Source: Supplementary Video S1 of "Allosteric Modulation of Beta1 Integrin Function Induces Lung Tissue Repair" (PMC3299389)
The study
The authors use co-cultures of human lung cells and a mouse emphysema model to study beta1 integrin in lung injury caused by the enzyme elastase, and test antibodies against this integrin.

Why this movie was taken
It is the untreated control in a set of three (control, elastase, elastase plus the antibody JB1a). Adult human lung fibroblasts (CCD-8Lu) overlaid with NCI-H441 lung epithelial cells sit on a collagen-I-coated flexible membrane, cyclically stretched by 2–10% at 1 Hz for up to 6 h. Blue: Alexa Fluor 647-labelled actin monomer loaded into cells, used to follow F-actin formation. Red: PhiPhiLux, a caspase 3/7 activity reporter. Green: dye for cell tracking (Sytox green in the caption, Syto 16 in the methods). Single panel, confocal, ×10 lens. Images were taken every 1 min, but this file has only 10 frames, so their spacing is unknown. The printed clock and scale bar label are hard to read.

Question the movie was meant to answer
In stretched cultures without elastase, how do labelled actin, the caspase signal and the cells behave over time?

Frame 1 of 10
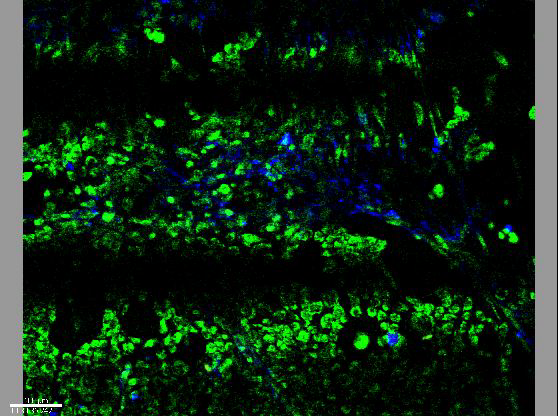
This co-culture mimics the alveolar wall: lung fibroblasts grip collagen I, largely through integrins containing the beta1 subunit, while H441 epithelial cells lie over them. In stretched cells generally, these integrins carry load from matrix to actin filaments, and fibroblast actin can realign within an hour of cyclic stretch (PMC2730820); losing that anchorage can trigger caspase-driven death. Rhythmic stretch stands in for breathing, and this untreated culture shows what stretch alone does, the baseline for judging elastase and JB1a.

At the start, the culture holds many small, rounded or cobblestone-like cells packed in sheets and clusters, probably the epithelial layer. Labelled actin is concentrated in patches and slanting strands between and beside them, where a few cells are spindle-shaped, as fibroblasts would be. The probe is loaded monomer, so bright patches may reflect uneven uptake as well as filament assembly. PhiPhiLux is confined to two small cells in the lower sheet, which also carry tracking dye, so any caspase 3/7 activity is rare, and debris or autofluorescence could look the same. The tracking dye marks most visible cells, which fits permeant Syto 16; if it were Sytox green, the same signal would mean leaky membranes. Nearly empty bands cross the whole culture between the sheets, either cell-free gaps or, more likely from their straight edges, membrane lifted out of focus by the stretch.

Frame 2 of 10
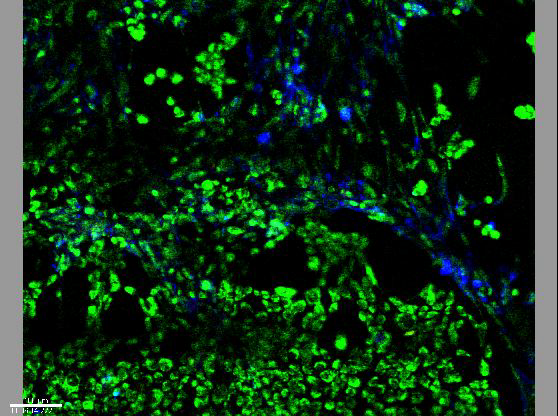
The culture is mostly holding its architecture, and the frame shows more of it rather than a rebuilt tissue. Cells now occupy most of the broad empty bands, while the isolated clusters and thin spindle-shaped cells beside them keep their arrangement as the whole culture shifts sideways by about two cell widths. That is too coordinated for migration or division, so those bands were probably membrane out of focus, not cell-free gaps. Smaller openings persist, including the paired arches lined by epithelial-like cells, and are more likely real holes in the layer.

Labelled actin follows elongated cells along the curved margin of one opening, where fibroblasts may be bearing tension between matrix and neighbours. On the left, actin also marks a group of cells and a slanting band running from it toward the lower sheet. Some of these strands lay in the formerly dark bands, so their appearance does not demonstrate new filament assembly. One actin-bright patch beside a large rounded cell has faded, perhaps through a focus change.

One small elongated cell in the lower sheet keeps its mixed PhiPhiLux and tracking-dye signal; the second candidate is no longer distinguishable. Caspase 3/7 activity, if that is what the cell reports, is not spreading under stretch alone.

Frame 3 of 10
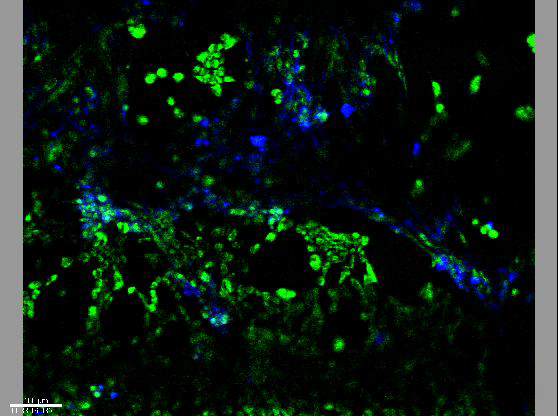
The actin-rich cells on the left are probably drawing together: their cluster becomes denser and shifts inward and upward by about two cell widths. Actin patches nearer the centre rise by more than a cell width, while most rounded dye-marked cells keep their places within a fraction of a cell. Membrane movement would carry these neighbours along, so local contraction, perhaps by fibroblasts, explains it better.

Meanwhile the focal plane cuts a different depth of the uneven tissue. The lower epithelial-like sheet fades to a haze across its whole width, as defocus would do; detachment would leave sharp, empty gaps. The packed central island, with tapered cells reaching toward the sheet below, stays in focus and keeps its outline. Cells lining the openings also stay put, so these openings are more firmly real holes.

Labelled actin persists along the curved margin to the right but fades over its crest. The cluster brightens together with its tracking dye, so compaction or focus could account for it without new filament assembly. PhiPhiLux shows no clear signal, but the earlier positive cell lies in the hazy sheet, so its state cannot be judged.

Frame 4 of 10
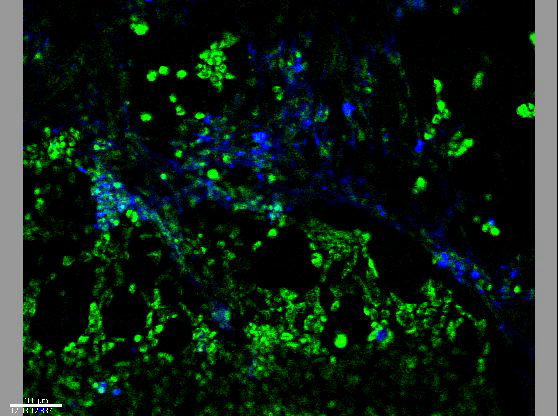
The epithelial layer is still present and attached, and its cells reappear across the upper part of the sheet that had gone hazy, in packed groups around the same openings. Cells could not detach and rebuild that pattern so precisely, which strongly supports defocus over loss. The lower margins of the paired openings are now resolved while their arched tops fade, as expected if these borders slope through the focal plane.

To the left, the actin-rich cluster moves inward and upward again, by about two cell widths, and the displacement fades with distance toward the centre. Rounded cells elsewhere share one small shift and do not follow. That pattern fits an actin-rich tissue shortening locally better than membrane deformation, though no force is measured. Running from this cluster, labelled actin now traces a continuous slanting band whose upper part showed mainly tracking dye before. This may be a fibroblast cable carrying tension; because focus also changed, the band does not prove new F-actin assembly.

With the sheet back in focus, the elongated cell with mixed PhiPhiLux and tracking dye reappears in its old place. It remains isolated, so stretch is still not producing detectable widespread caspase 3/7 activity.

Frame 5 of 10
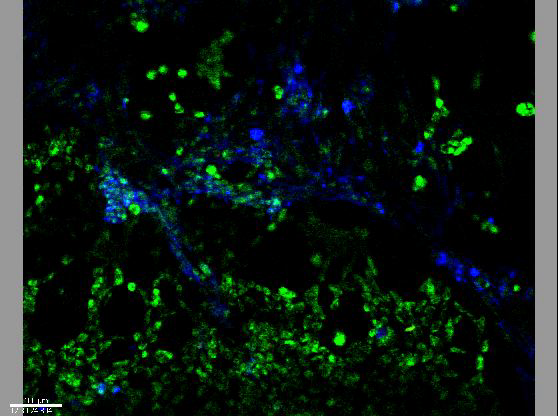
The actin-rich cells on the left are probably pulling together against their attachments. Their cluster moves inward and slightly upward for a third interval, by about one cell width, while rounded cells nearby shift much less. Repeated motion in the same direction, not shared by those cells, favours contraction over membrane movement.

From this cluster, labelled actin now follows a narrower, straighter band that reaches almost to the actin patch in the lower sheet. A taut fibroblast bundle spanning two anchored groups would look like this, with myosin pulling on actin and beta1 integrins holding its ends to collagen. Better focus on its lower part could also explain the added length, so new filament assembly is unproven.

Beside the band, the central epithelial-like island and an upper cluster fade to hazes that keep their outlines, which fits defocus rather than detachment. The elongated cell in the lower right sheet still carries PhiPhiLux with the tracking dye, well above equally dye-bright neighbours, so dye bleed-through is unlikely. It remains isolated, so caspase 3/7 activity is not spreading.

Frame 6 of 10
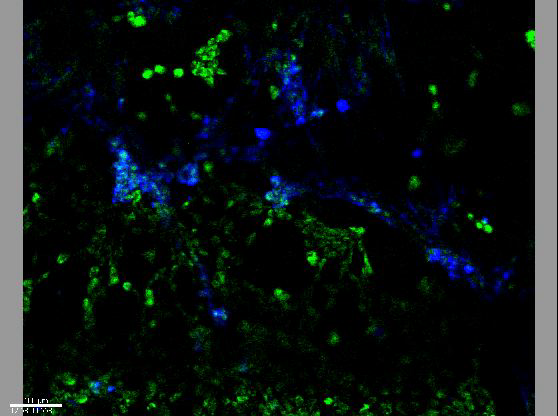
The actin-rich cells on the left are probably still contracting, as their cluster shifts upward and inward for a fourth interval, by two to three cell widths, its largest step so far. Most rounded cells nearby drift slightly the other way together, so neither a uniform shift nor a general deformation of the membrane explains this. Beside the cluster, labelled actin forms a ring, perhaps the cortex of a rounded cell or a curled group of cells.

The slanting actin band is no longer continuous. Its upper middle fades, while its lower part lies further inward and still leads to the patch in the lower sheet, which barely moves and is now brighter. The patch may be a firm anchorage, but the band is less securely a single taut cable than I suggested. Defocus is likelier than breakage, because the lower sheet hazes at the same time as the central island and upper cluster sharpen.

PhiPhiLux remains without clear signal. The positive cell lies in the hazy sheet, so it cannot be checked.

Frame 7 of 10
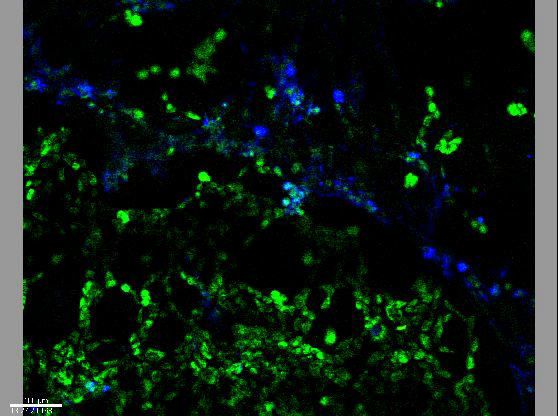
The epithelial sheet has survived: nearly all of the lower sheet resolves again as cobblestone-like cells around the same paired openings, so its last haze was defocus, not detachment. The slanting actin band and its end patch have dimmed just as these neighbours sharpened. They probably belong to a different layer, perhaps fibroblasts at another depth, though local actin disassembly is possible.

The left actin-rich cluster has lost its compact shape and its ring. Labelled actin is now a diffuse strand running inward and upward, with a dark gap between it and an arch of dye-marked cells below. A bright rounded cell at the top of this arch has kept its place since it was surrounded by actin-rich tissue, and the strand now lies several cell widths above it. The actin-rich layer has probably pulled off these cells and opened the gap, although part of its dimming may be defocus. The central actin patch also shifts about two cell widths toward the curved strand while nearby rounded cells barely follow, which fits a local pull.

The elongated cell with PhiPhiLux and tracking dye is visible again, unchanged in place and shape, now that the lower sheet is in focus. Its signal has not spread to neighbours, so caspase 3/7 activity remains rare at most.

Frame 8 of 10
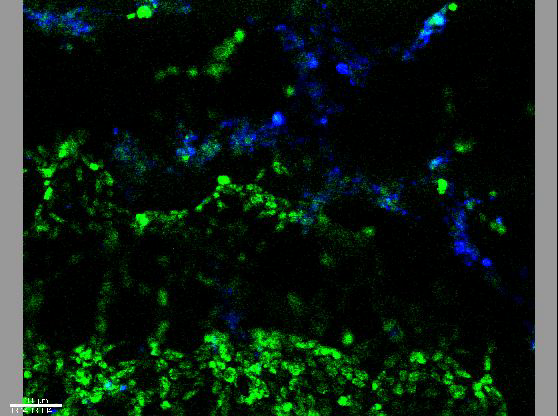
The actin-rich network keeps moving differently from its neighbours, probably as a linked, tension-bearing layer. Dye-marked cells almost everywhere share one sideways shift, as whole membrane movement would produce, but upper actin patches also rise by more than a cell width. The diffuse strand on the left is now a broken row of patches well above the arch of epithelial-like cells, whose border is sharp, so the opening between them looks increasingly like a real gap.

The strand along the right margin and two cells beside it travel roughly one and a half times as far as the shared shift. Contracting fibroblasts could drag attached cells this way, though a local difference in membrane strain could too.

The curved strand breaks into patches, and the central actin patch dims with its tracking dye as epithelial-like cells beside it sharpen, so defocus is likelier than filament loss. A dye-marked strand now rich in actin at upper right has probably come into focus.

The upper part of the lower sheet hazes again while cells below stay crisp, favouring defocus over detachment. The PhiPhiLux-positive cell lies in the hazy part and cannot be checked; no other visible cell shows a clear signal.

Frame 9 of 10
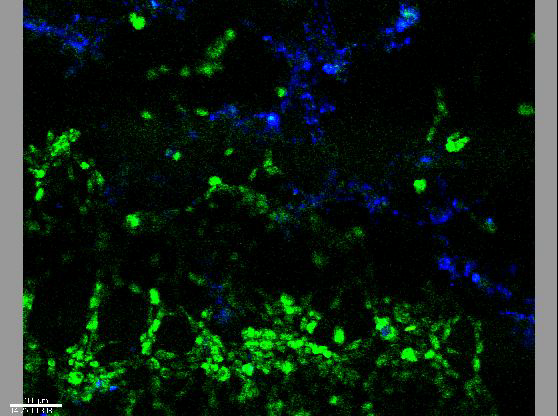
The right-hand actin network probably recoils or is passively strained: one bright cell beside the strand travels about two and a half times as far as its neighbours, back to roughly the place it held before its last jump. Such a reversal fits elastic strain, perhaps a different phase of the stretch cycle, better than lasting contraction. The strand's upper segment also moves inward, leaving a gap above its lower segment. Local slippage could separate them; a sloping strand crossing a shifting focal plane could too, so the gap does not prove rupture.

On the left, most of the actin row above the epithelial-like arch has gone, leaving a short piece near the upper centre and a few rounded dye-marked cells in place. It may have retracted further, left the focal plane or lost its actin, and granular actin sharpening at top centre favours some change of focus. Neither change establishes filament turnover.

The arched tops of the lower sheet resolve again as its lower cells haze, further evidence of defocus rather than detachment there. The elongated cell in the lower right sheet returns with them, still carrying PhiPhiLux with tracking dye. Its position and outline match the earlier cell, but no spread is visible, and whether the signal is caspase 3/7 activity remains uncertain.

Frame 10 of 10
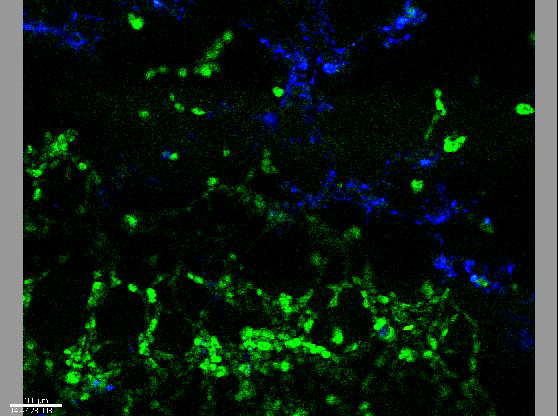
The co-culture ends this interval quietly, with the lower epithelial sheet still attached but the middle and upper tissue reduced to islands and strands. Upper cells of the lower sheet come back into view, as thin, branching cells bridging groups and lining the same openings. These bridges probably resolve through refocusing, since new growth would be unlikely to appear at so many borders together.

Above the sheet, dye-marked tissue covers only about a fifth of the area it did in frame 2, whereas the lower sheet has kept about four-fifths. Rounded cells and clusters remain visible there, but the spindle-shaped cells and dense middle sheet around them do not. Local retraction or detachment is therefore likely, although flat cells below the focal plane could be missed.

Most cells and actin patches now share one small sideways shift, including the upper segment of the right-hand strand, so no local contraction is evident. The strand's lower end fades, while the curved central strand keeps its shape. A central actin patch also dims along with its tracking dye, so net F-actin gain or loss remains unproven.

The elongated PhiPhiLux-positive cell keeps its place among its neighbours. Equally bright cells nearby lack its mixed signal, so simple dye bleed-through is less likely. Caspase 3/7 activity may be real in that cell, but it has not visibly spread.

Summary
Cultured lung fibroblasts usually hold collagen through beta1-containing integrins linked to contractile actin, while H441 cells form a layer above. In this stretched control, the lower epithelial sheet persisted, but the actin-rich middle and upper tissue pulled together and thinned. The hour digits of the clock run from 11 to 14, so the movie covers between two and four hours, or roughly 15 to 25 minutes per frame.

In frames 1–2, epithelial-like cells formed sheets around openings, with labelled actin between them. From frame 2 to frame 6, an actin-rich cluster on the left moved inward and upward in four successive steps, about eight cell widths in all, while dye-marked cells elsewhere shared only uniform shifts. A slanting actin band became continuous and then interrupted. In frames 7–8, the cluster became a diffuse strand lying above a new dark gap, bordered by an arch of dye-marked cells. By frames 9–10, most of that strand was gone from view, and extra motion in the right-hand network had reversed and stopped.

The lower sheet repeatedly disappeared and returned around the same openings, so those losses were mainly defocus. Above it, dye-marked tissue fell to about a fifth of its frame 2 area and did not return: the dense middle sheet, the central island and the spindle-shaped cells are not resolved at the end. Retraction or detachment there is likely, though cells below the focal plane cannot be excluded. PhiPhiLux stayed near absent.

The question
The movie answers this partly. Without elastase, cells of the lower sheet mostly kept their neighbours, and there was no detectable widespread caspase 3/7 activity. One small elongated cell carries PhiPhiLux with tracking dye in every frame in which its sheet is in focus (1, 2, 4, 5, 7, 9 and 10), without spread. The reporter can be seen at this scale: the paper's second movie, by file order elastase, shows a dozen or more PhiPhiLux-rich spots in several frames and a retracting sheet edge, though display settings may differ. Labelled actin redistributed, first into the moving cluster and later into scattered strands, but focus changes and uneven probe loading prevent a measure of net F-actin assembly. Stretch effects still require an unstretched control, and file order alone links each movie to its treatment.

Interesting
First, the left actin-rich cluster moved separately from rounded cells between frames 2 and 6, with displacement fading toward the centre, then spread out above a gap. Fibroblasts may shorten and tear tissue off weaker anchorages even without elastase. Confidence is high for relative motion, moderate for contraction. Membrane-bound beads, z-stacks and myosin inhibition with blebbistatin could test it.

Second, epithelial-like cells keep lining the paired openings in the lower sheet. Stable borders could reflect anchored fibroblasts, missing matrix or arrested wound closure. I am fairly sure the openings persist, but unsure why. Collagen imaging, a fibroblast marker and volume imaging could separate these explanations.

Third, the elongated PhiPhiLux-positive cell holds its place and shape from the first frame to the last, and its signal relative to the tracking dye does not rise. An apoptotic cell would usually be expected to round, fragment or detach over hours, so dead debris, autofluorescence or trapped dye fit at least as well as sublethal caspase activity. I am confident that it is one persistent object, but not that it reports caspase. Single-dye controls, a caspase inhibitor and annexin V could distinguish them.

